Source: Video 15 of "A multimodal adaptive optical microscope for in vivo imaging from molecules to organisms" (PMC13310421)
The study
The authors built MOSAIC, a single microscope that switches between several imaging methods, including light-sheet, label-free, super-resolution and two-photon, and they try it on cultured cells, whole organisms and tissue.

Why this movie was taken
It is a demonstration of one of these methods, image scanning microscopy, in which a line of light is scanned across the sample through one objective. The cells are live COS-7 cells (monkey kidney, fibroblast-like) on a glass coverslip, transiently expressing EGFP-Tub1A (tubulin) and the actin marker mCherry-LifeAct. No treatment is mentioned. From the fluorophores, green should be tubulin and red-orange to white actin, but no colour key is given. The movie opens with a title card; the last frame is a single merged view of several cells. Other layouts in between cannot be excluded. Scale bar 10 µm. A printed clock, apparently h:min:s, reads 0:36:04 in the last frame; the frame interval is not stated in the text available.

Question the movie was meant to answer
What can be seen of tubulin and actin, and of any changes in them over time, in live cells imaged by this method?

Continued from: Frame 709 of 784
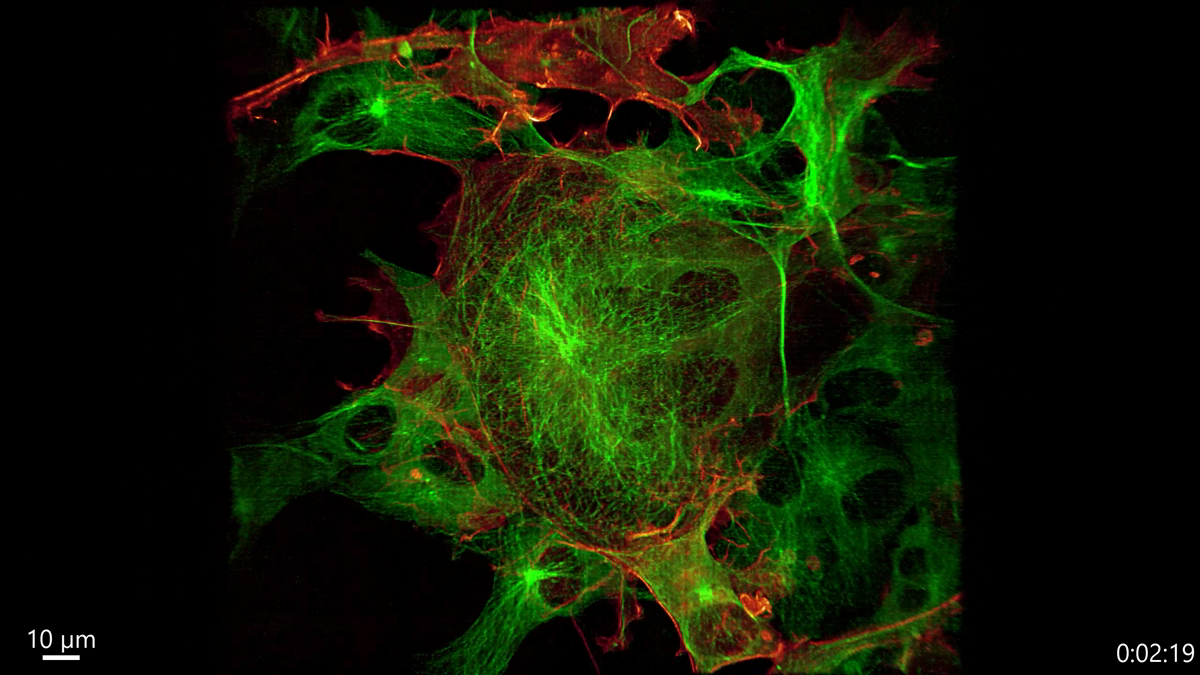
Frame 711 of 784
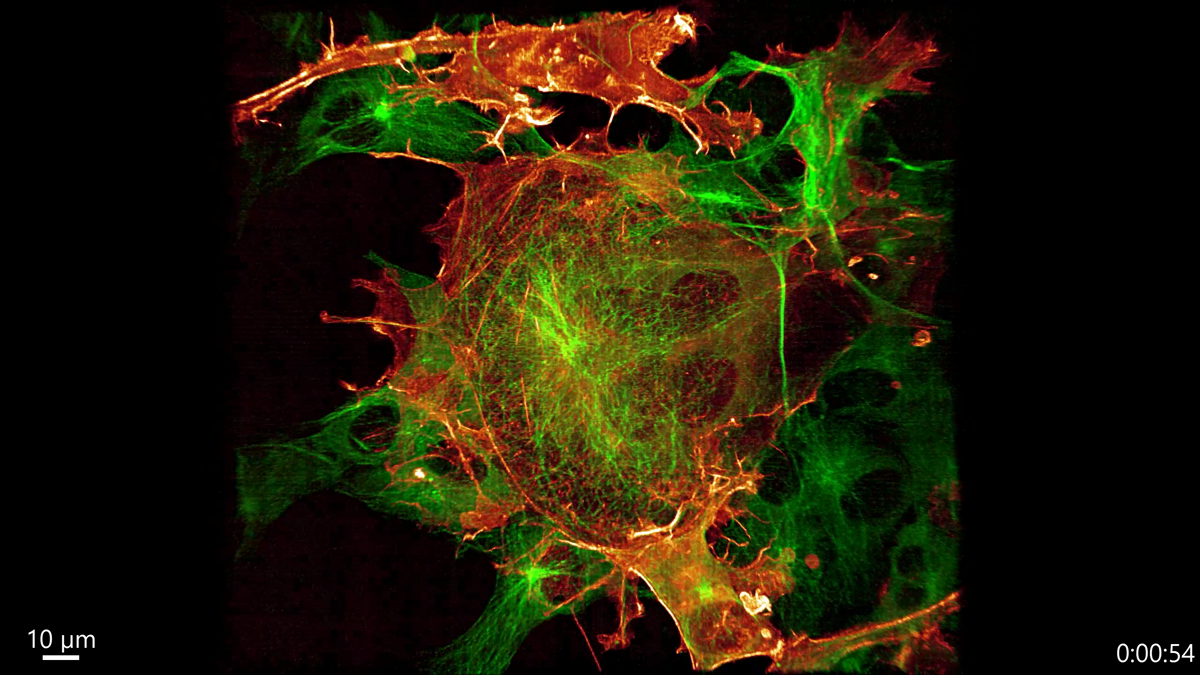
The COS-7 cells show no new behaviour here: the clock steps back from 2:19 to 0:54, but both times display the same recorded volume, because each one is held for about 3.5 minutes. The central cell's early microtubule sheaf, the straight tubulin process and the upper cell's splayed actin tuft look alike for that reason, so this pair says nothing about how fast either network changes. LifeAct brightens in every cell at once, which is its display returning rather than actin assembling.

With both networks displayed, the V-shaped stress fibres lie within or beside the sheaf, one arm nearly parallel to it. In other cells, microtubules can grow along stress fibres toward adhesions, so actin may help guide the sheaf. However, the earlier forward passes showed the sheaf splaying while these stress fibres persisted, so they are probably not enough to hold it together. The left lobe's outer rim is rich in LifeAct but poor in tubulin, as expected for a thin, actin-dominated margin.

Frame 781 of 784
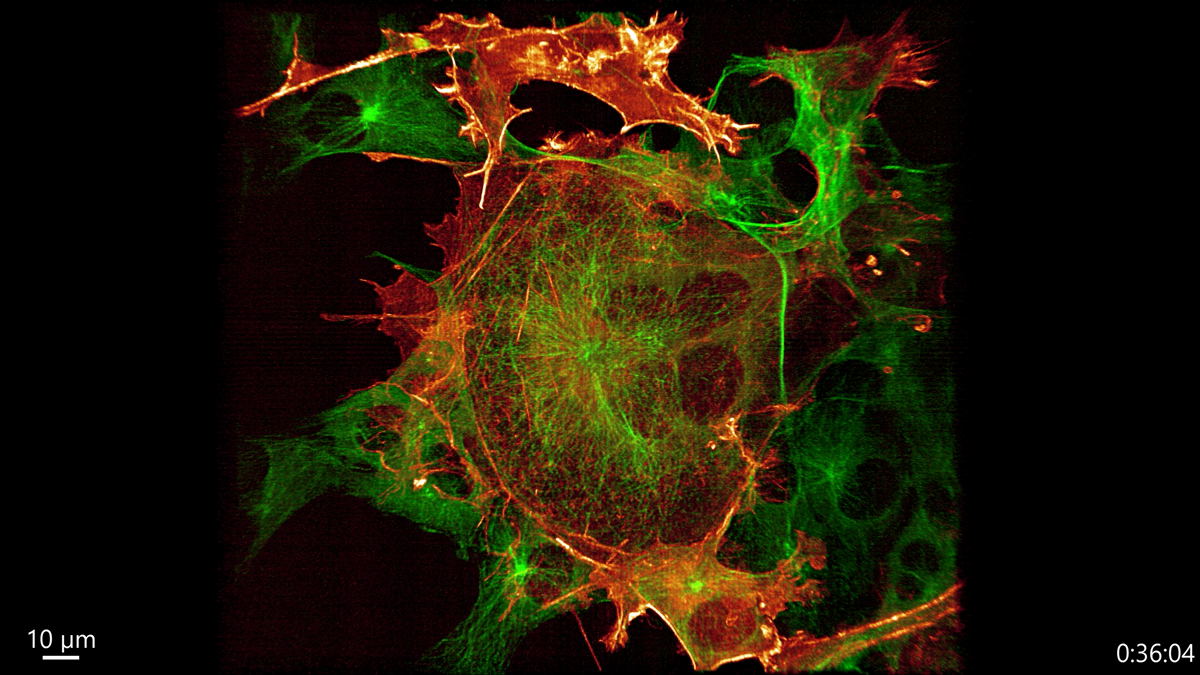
The COS-7 cells combine durable anchorage with continual filament rearrangement, and this forward pass from 0:54 to 36:04 shows both networks together. The central cell keeps its microtubule sheaf at 6:58, loosens it by 11:49 and spreads it into a broad fan by 17:53, but the array evens out gradually rather than in one step. Tubulin in the sheaf's sector exceeds the average around the focus by about 35% at the start, still about 25% near 18 minutes and under 10% at the end. The V-shaped stress fibres keep their place while the focus shifts toward the nuclei, so these actin anchors probably do not fix the centre's position.

Behind the upper-left margin, fine actin becomes more distinct straight bundles by 17:53, with microtubules nearly parallel, while the upper cell's process spreads its tuft onto that margin. Pulling at this contact could align actin, but neither force nor attachment was measured.

Tubulin already follows the border of the upper gap by 11:49 and forms a longer, smooth arc once the gap has enlarged, probably microtubules gathered and bent along its concave edge.

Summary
These COS-7 cells keep long-lived actin anchors while the rest of their cytoskeleton is rebuilt around them. The frames follow one untreated recording of 11 image volumes about 3.5 minutes apart, spanning about 35 minutes and replayed forwards and backwards. At clock zero, the large central cell has V-shaped stress fibres, a long border cable and a dense microtubule sheaf beside several nuclei, and part of its thin margin lies beneath its neighbours. The sheaf loosens by about 12 minutes and evens out gradually into a radial array, whose focus ends about 6 µm nearer the nuclei. The V-shaped fibres stay within about 0.5 µm, probably held by adhesions.

Peripheral actin changes more. The upper cell's tuft, still compact at 14:33, spreads into a fan by about 21 minutes and becomes a strand overlying its neighbour by about 25. Two gaps in or beside that cell merge between about 18 and 21 minutes. Folded actin resembling dorsal ruffles shifts across it. A sheet at the central cell's lower margin withdraws between about 25 and 28 minutes. Turnover, motor sliding and contractility probably drive these changes, but none was measured.

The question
The movie answers this partly. It clearly shows both networks in live cells: tubulin as separate filaments or small bundles, and actin as stress fibres, spikes, cables and ruffle-like folds (frames 241, 481, 781). Optical sections separate upper-surface puncta from basal bundles, and overlapping cells from each other (frames 315, 415). Slow change is also clear: actin remodelling in frames 545 and 623, and microtubule rearrangement in frames 709 and 781. The displayed volumes are about 3.5 minutes apart, so they cannot follow growth or shrinkage of single microtubule ends. The printed clock runs on while each volume is held, so frames a minute or two apart, such as 709 and 711, can be the same image. Frame 631, with both displays dim during a backward replay, shows why brightness and playback order must not be read as biology.

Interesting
The central cell appears to contain three or four nuclei served by one main microtubule focus, whose sheaf becomes radial. Extra centrosomes might have clustered after failed division or fusion. I am confident of the rearrangement, moderately of multinucleation and unsure of the centrosomes. Labelling DNA, membrane, centrin and EB3 would test this.

The central cell's LifeAct-rich left sheet lies below its tubulin-bright neighbours, so it has probably spread under them. The layering at clock zero is clear, the history a guess. Membrane dyes of different colours in each cell, imaged from first contact, would test it.

The upper cell's tuft becomes a strand over its neighbour while straight bundles sharpen behind the neighbour's margin. Tension across a contact could align that actin. The timing is reasonably clear, the causal link a guess. Adhesion markers, with laser cutting of the strand while tracking recoil and bundle alignment, would test it.

The straight tubulin cable beside the central cell lasts throughout with little LifeAct signal. It could be a microtubule-stiffened process or an intercellular bridge. Persistence is clear, identity uncertain. Membrane labelling, acetylated-tubulin staining and electron microscopy could identify it; photobleaching would show whether its microtubules turn over.

